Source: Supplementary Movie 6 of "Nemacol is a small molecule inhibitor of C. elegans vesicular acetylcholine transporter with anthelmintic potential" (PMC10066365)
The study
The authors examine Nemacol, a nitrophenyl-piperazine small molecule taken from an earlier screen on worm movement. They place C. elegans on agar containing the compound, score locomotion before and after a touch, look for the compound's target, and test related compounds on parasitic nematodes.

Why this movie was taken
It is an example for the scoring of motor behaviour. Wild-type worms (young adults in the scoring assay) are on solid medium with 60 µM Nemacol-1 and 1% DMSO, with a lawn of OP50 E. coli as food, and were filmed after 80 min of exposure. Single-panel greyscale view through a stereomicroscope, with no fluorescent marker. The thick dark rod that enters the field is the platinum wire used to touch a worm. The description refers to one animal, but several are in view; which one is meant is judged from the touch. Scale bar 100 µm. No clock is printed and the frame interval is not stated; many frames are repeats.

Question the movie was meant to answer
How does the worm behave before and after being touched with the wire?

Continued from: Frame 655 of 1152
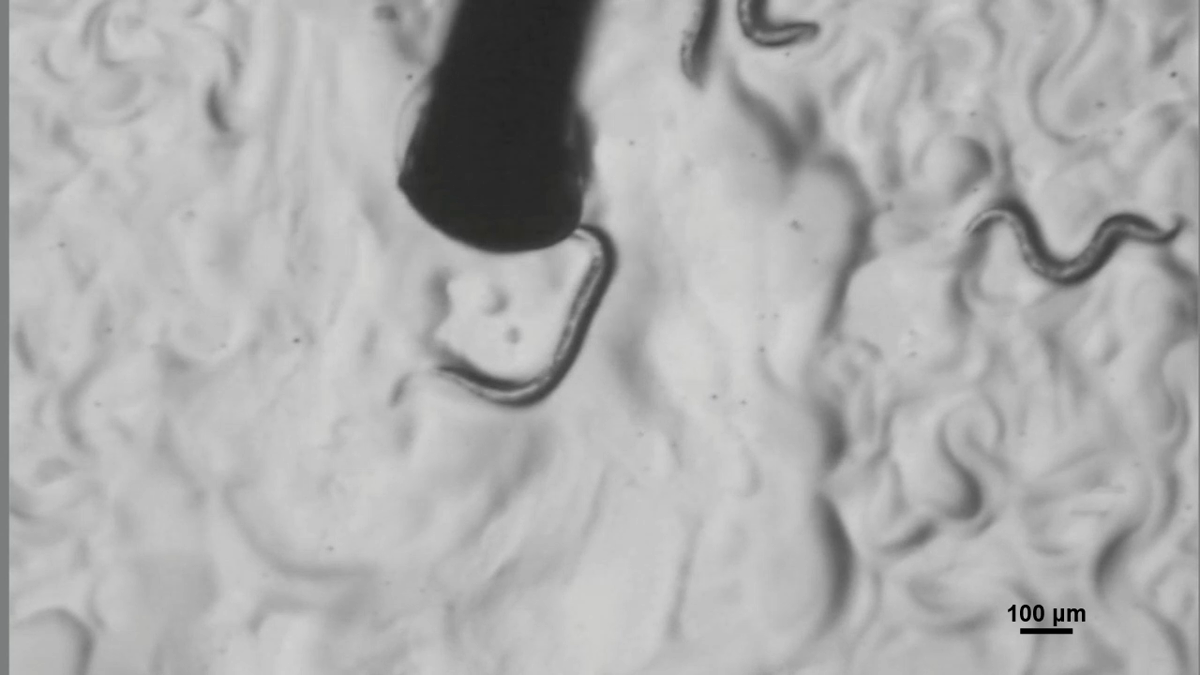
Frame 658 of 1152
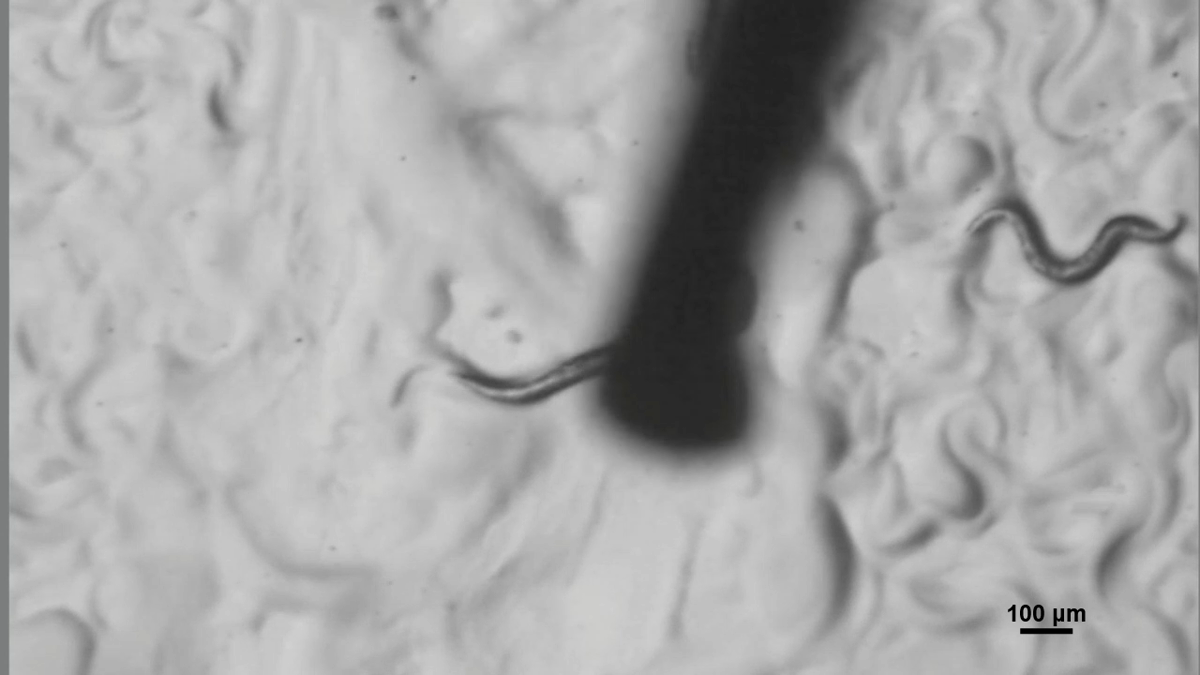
The wire now sweeps the worm's front half to its other side, and the body yields rather than driving an escape. In one abrupt step, the anterior swings with the wire and the main arch opens from a tight J to a shallow curve that disappears under the wire. The presumed tail slides only about 20 µm headward, as a pull from the front would produce and opposite to a reversal. After that step the visible posterior holds still, with no travelling wave.

The arch's easy opening makes strong, rigid body contraction less likely and favours friction or surface film for its earlier persistence. The evidence is limited, because a platinum wire can overpower even actively contracting muscle. The head and front half are hidden, so a local response there could be missed, and these few frames cannot exclude a delayed one. The neighbour keeps its bends, so the disturbance is local to the touched worm.

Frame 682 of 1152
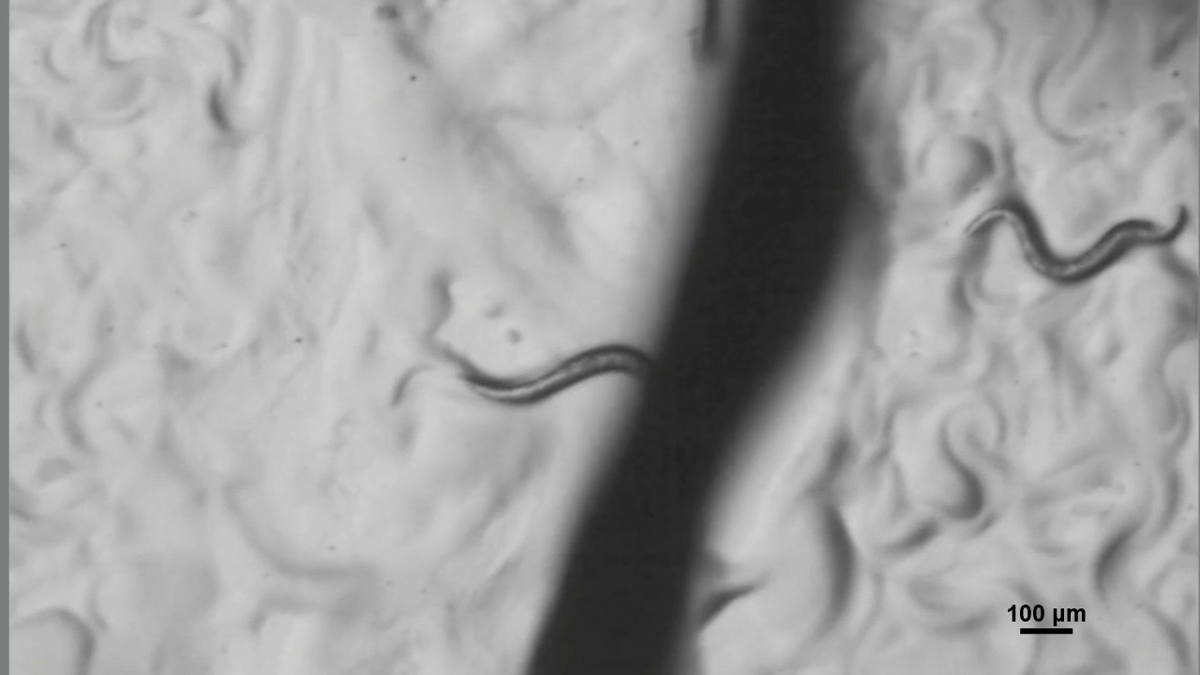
The worm's motor circuit again fails to turn strong head contact into escape. When the wire briefly lifts, the front half lies almost straight and only the narrow tip bends toward the wire. The wire then presses the head again, and through that hold the exposed body neither arches nor backs away, so sustained contact recruits no visible wave.

The front half bends only when the wire sweeps across it, curving over in the direction of the sweep, while the presumed tail slips no more than about 20 µm headward. A reversal should instead carry the tail backward and bend the posterior too. The anterior is therefore probably being pushed and pulled by the wire, although its hidden part could be contracting.

The body's ease of bending argues further against rigid paralysis, but weak output, sensory loss and command failure all remain possible. The neighbour, with no wire near it, is more active: its outer bend flattens by up to about 25 µm and its outer tip swings round to form a bend in the opposite direction. The inner bends stay fixed, so its muscles can reshape half the body without driving a crawl.

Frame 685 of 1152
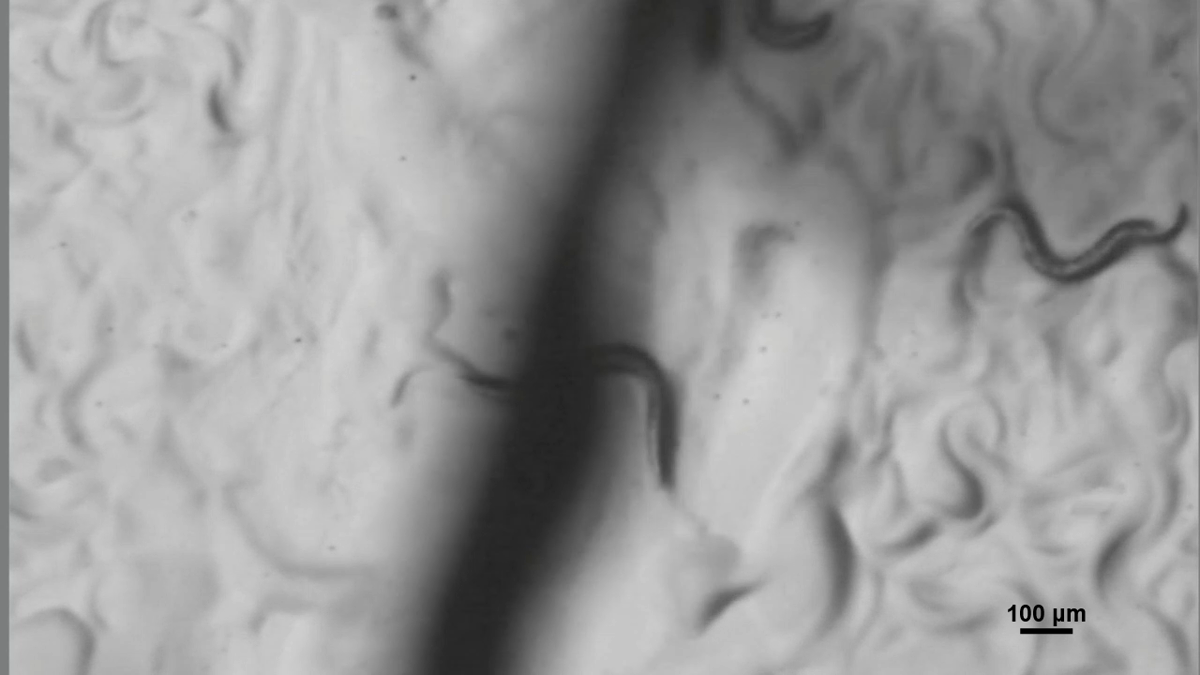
The worm's front half stays folded as the wire comes off it, with no escape wave. The wire, now blurred and so probably raised above the lawn, passes back over the mid-body and exposes the anterior. The anterior turns through roughly a right angle behind the neck and then runs nearly straight for about 200 µm to the presumed head. The presumed tail and the visible rear stay where they were, so the worm has not backed up even though its anterior has just been pressed and swept.

The bend follows the sweep described in the last note, which supports passive folding over active contraction of the hidden part. The body neither springs straight nor curls further once free. Surface film and friction probably hold it there, with too little muscle force to re-form a wave, although a held contraction could look the same. Only a few frames have passed, so a delayed response is still possible. The deeply bent neighbour does not change.

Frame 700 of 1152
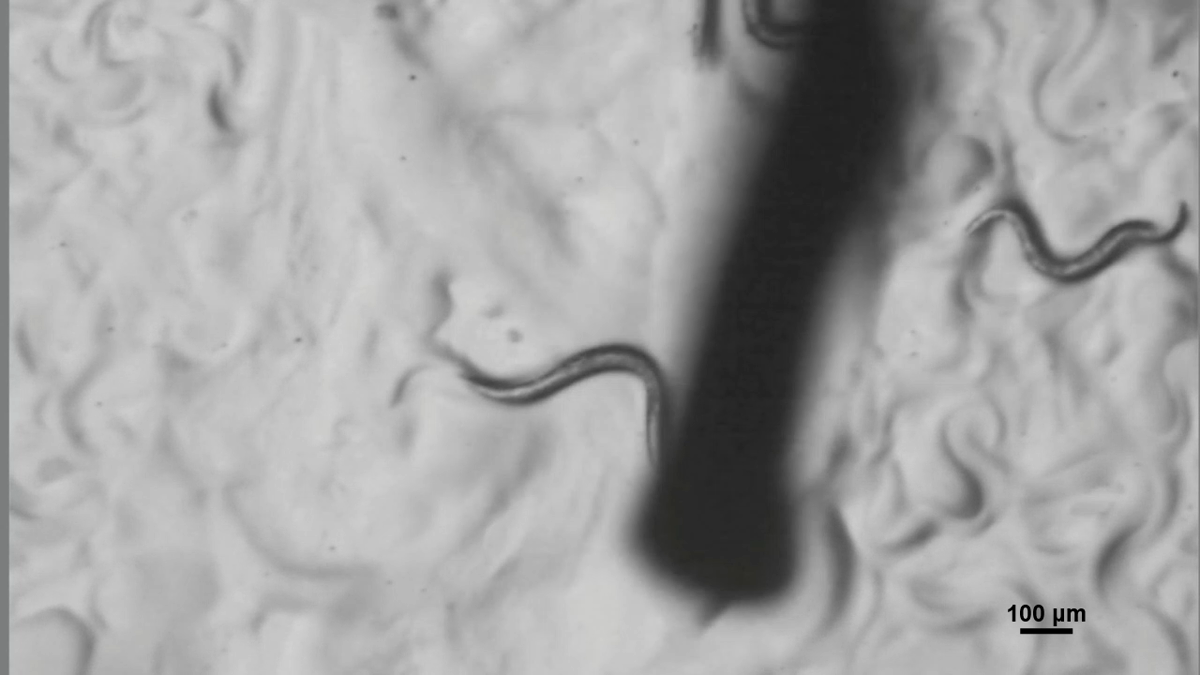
The worm's motor circuit remains without a visible escape, now with most of the body in view as the raised wire passes over it toward the head side. The mid-body hidden in the last note links the shallow bend near the presumed tail to the sharp turn of the anterior in one smooth S. Neither bend moves along the body as it is uncovered, and the tail stays in place, so the worm is neither reversing nor crawling forward.

The opposing bends resemble a crawling posture, but the last sweep probably imposed them. The smooth curve fits an intact, pressurised body being bent, and friction and surface film could hold it there without muscle work. Held contraction remains possible.

The wire's blurred end now hides the head tip, so small head movements could be missed, and contact is uncertain. The deeply bent neighbour stays still too, so neither animal shows spontaneous crawling here.

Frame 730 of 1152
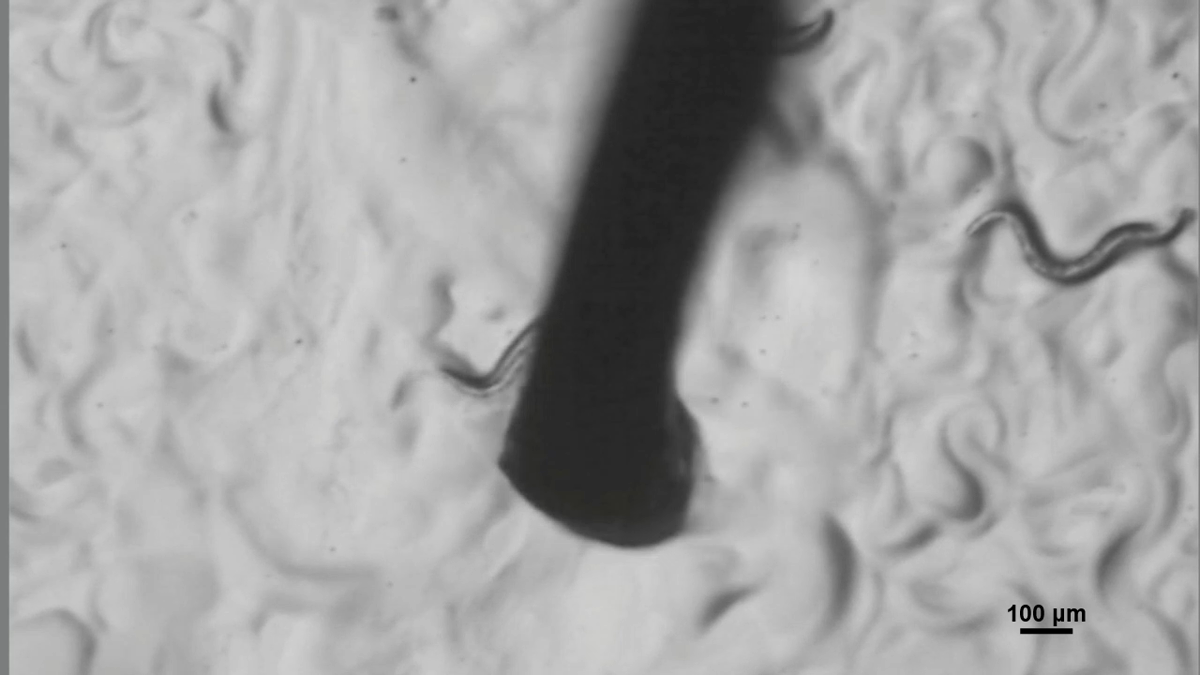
The touched worm now shifts clearly tailward, but the wire's push explains this at least as well as a reversal. While the wire settles into focus beside the presumed head, the S-shaped body holds still, so its motor circuit starts nothing on its own. The wire then sweeps over the anterior toward the tail. At first the exposed rear hardly moves; as the sweep continues, the bend near the tail tightens into a steep V and lies roughly 50 µm closer to the tail tip, with thicker body reaching into the narrow tail track.

This is the direction an anterior-touch reversal would take. However, the shift comes only as the wire advances the same way, and slack body pushed from the front would buckle like this. Active posterior contraction could add to it; continued backing once the wire stops would support that.

The untouched neighbour holds the shape it has just taken, with no crawling.

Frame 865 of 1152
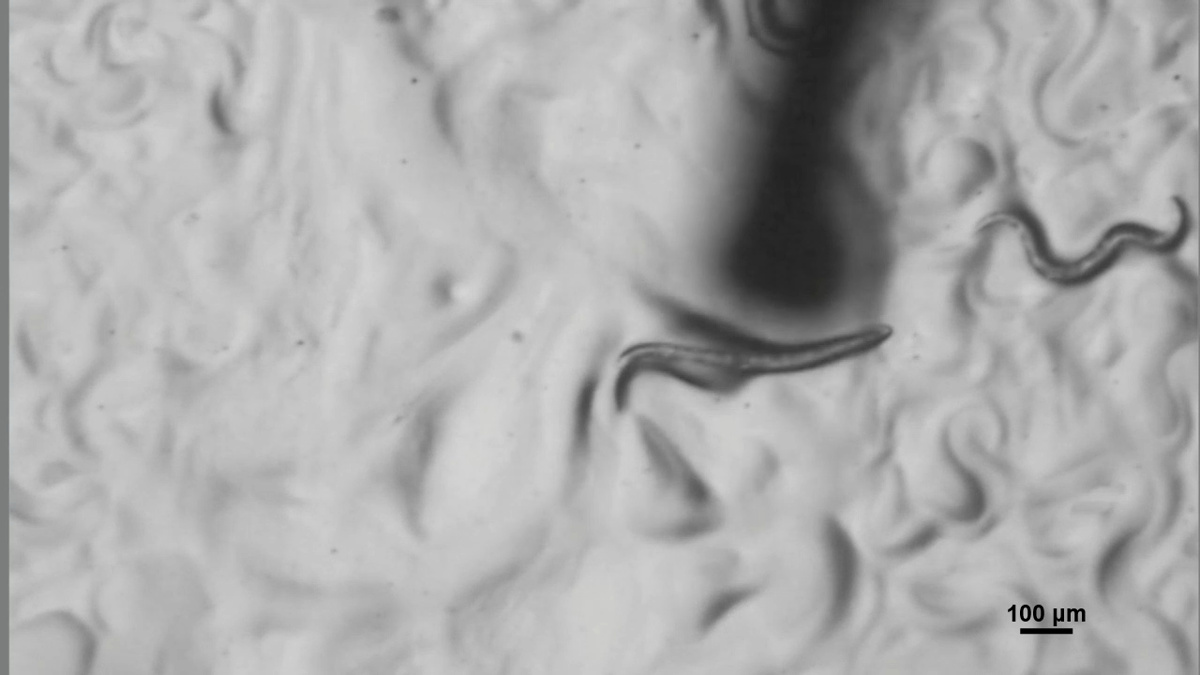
The worm's tailward shift stops once the wire lifts, so it was probably passive. The body keeps one S-shape, with no travelling wave, while the wire moves round to the tail side, and this argues against a sustained reversal.

The posterior is now stimulated, which in untreated worms normally recruits posterior touch neurons, forward command interneurons and crawling away. Here the wire sweeps over the presumed tail and the arch opens into a nearly straight body. It then presses the tail end again, and by the latest frame the body has swung to the opposite side, pivoting near the presumed head. The head stays close to the scrape and shows no clear forward advance, although its end now bends in a hook. That hook could be drag against the lawn or weak local contraction.

Failure to escape from either end makes loss of anterior touch sensing alone unlikely; a shared command or motor deficit fits better, but broader sensory loss remains possible.

The other animals do contract. With the wire well away, the upper animal slowly curls one end inward from an open hook toward a ring, while its other end draws out of its furrow. The change is steady and untouched, so it is probably active bending. The neighbour curls its outer tip further back while its inner bends stay fixed.

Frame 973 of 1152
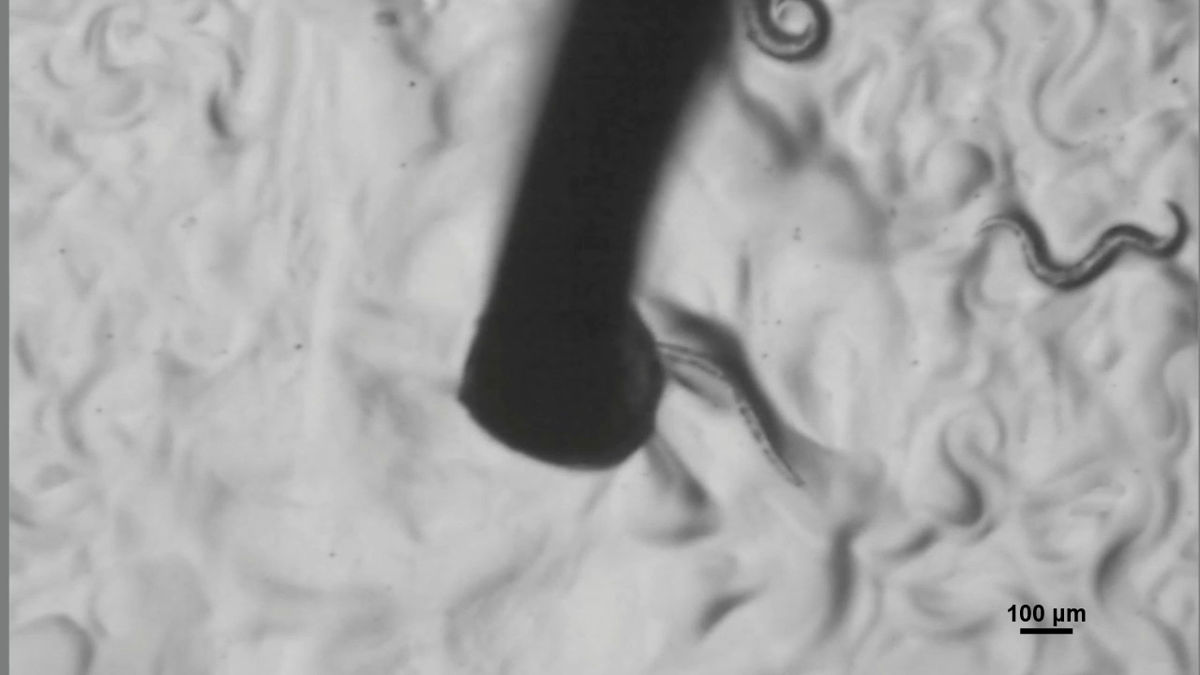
The worm still does not escape when its posterior is pressed. The wire bears down on the presumed tail half and sweeps it across, leaving the body in an inverted V. The anterior hook keeps its shape and place beside the scrape, so the worm has not crawled forward, which is the usual response to posterior touch. Once the wire lifts, the V neither relaxes nor travels, even while the wire moves round to the head side. The unchanged hook, with no foraging movement, weakens my suggestion of local contraction and favours passive bending. The wire now covers the head again, and the visible posterior stays still.

The upper animal, partly in view, has closed its curl into a tight ring with the tip tucked inside. The wire's shaft crossed it for part of this time, but the curl continues the one it was already making untouched, so active contraction is likelier than displacement. Coiling can reflect unbalanced dorsal and ventral contraction. Worms with a weakened vesicular acetylcholine transporter coil strongly and move very little (PMC8664489), so a shared cholinergic deficit is plausible, though the movie does not report transmitter release. The neighbour's tip shifts slightly without crawling.

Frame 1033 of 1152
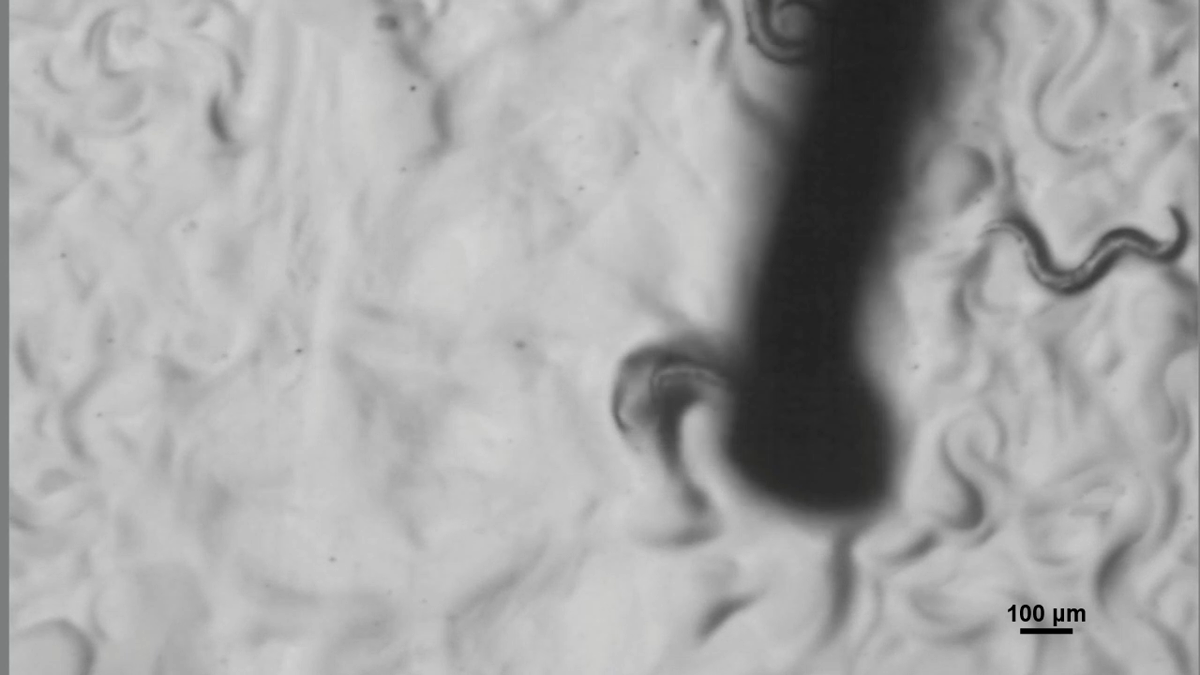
The worm's motor circuit again fails to turn head contact into a reversal. When the wire lifts off the anterior, the inverted V neither relaxes nor travels. The wire then returns and presses the head side a second time. Afterward the front end lies in a tighter hook just outside its previous line, while the old furrow is still visible inside it. The posterior arm and presumed tail stay in their track throughout, so the worm has not backed up.

The hook appears only across the period of contact and does not change once the wire is raised, so passive folding is likelier than active head withdrawal, though a brief contraction hidden under the wire is possible.

The wire, blurred, now covers the posterior half. Contact is uncertain, and the exposed hook makes no forward advance.

The upper animal stays coiled each time it is exposed. It closed this coil gradually rather than at a touch, so the posture fits sustained unbalanced muscle tone, although friction could help to hold it. The sinusoidal neighbour does not crawl.

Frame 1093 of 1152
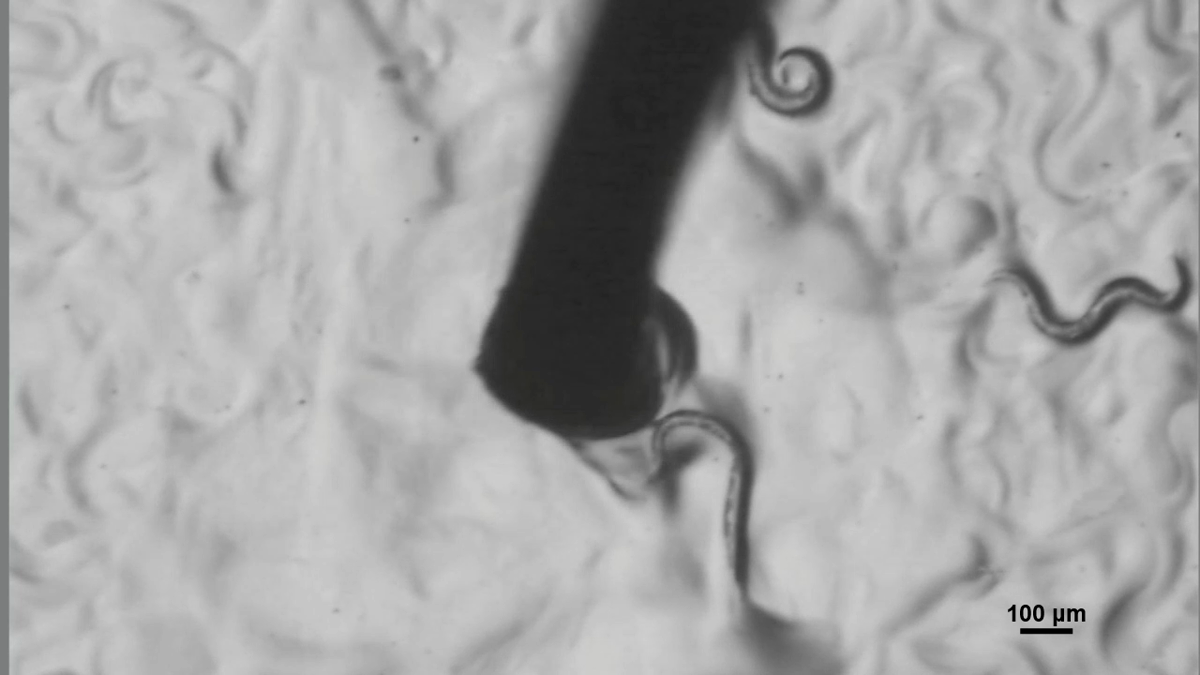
The worm's motor circuit again fails to convert touch at the presumed tail into forward crawling. The wire, now in focus at the lawn, presses the posterior half and sweeps across it. The posterior arm swings from a slant to nearly straight beneath the hook, with scraped lawn piled at its end. The hooked anterior stays in its furrow, so the body pivots without advancing. Once the wire lifts, the new cane shape neither relaxes nor carries a wave, which again points to passive displacement held by friction and surface film.

The wire then comes back into focus at the head and covers the outer part of the hook. The posterior arm does not back up, though this contact is too recent to exclude a delayed reversal.

The upper animal is now largely in view: one end is a tight coil and the other curves over the opposite way in a looser hook. Its contraction is therefore local and unbalanced along the body, not a whole-body spiral. It and the sinusoidal neighbour otherwise keep their shapes and shift mainly with the whole field. A shared motor or command deficit still fits best, but broad sensory loss is not excluded.

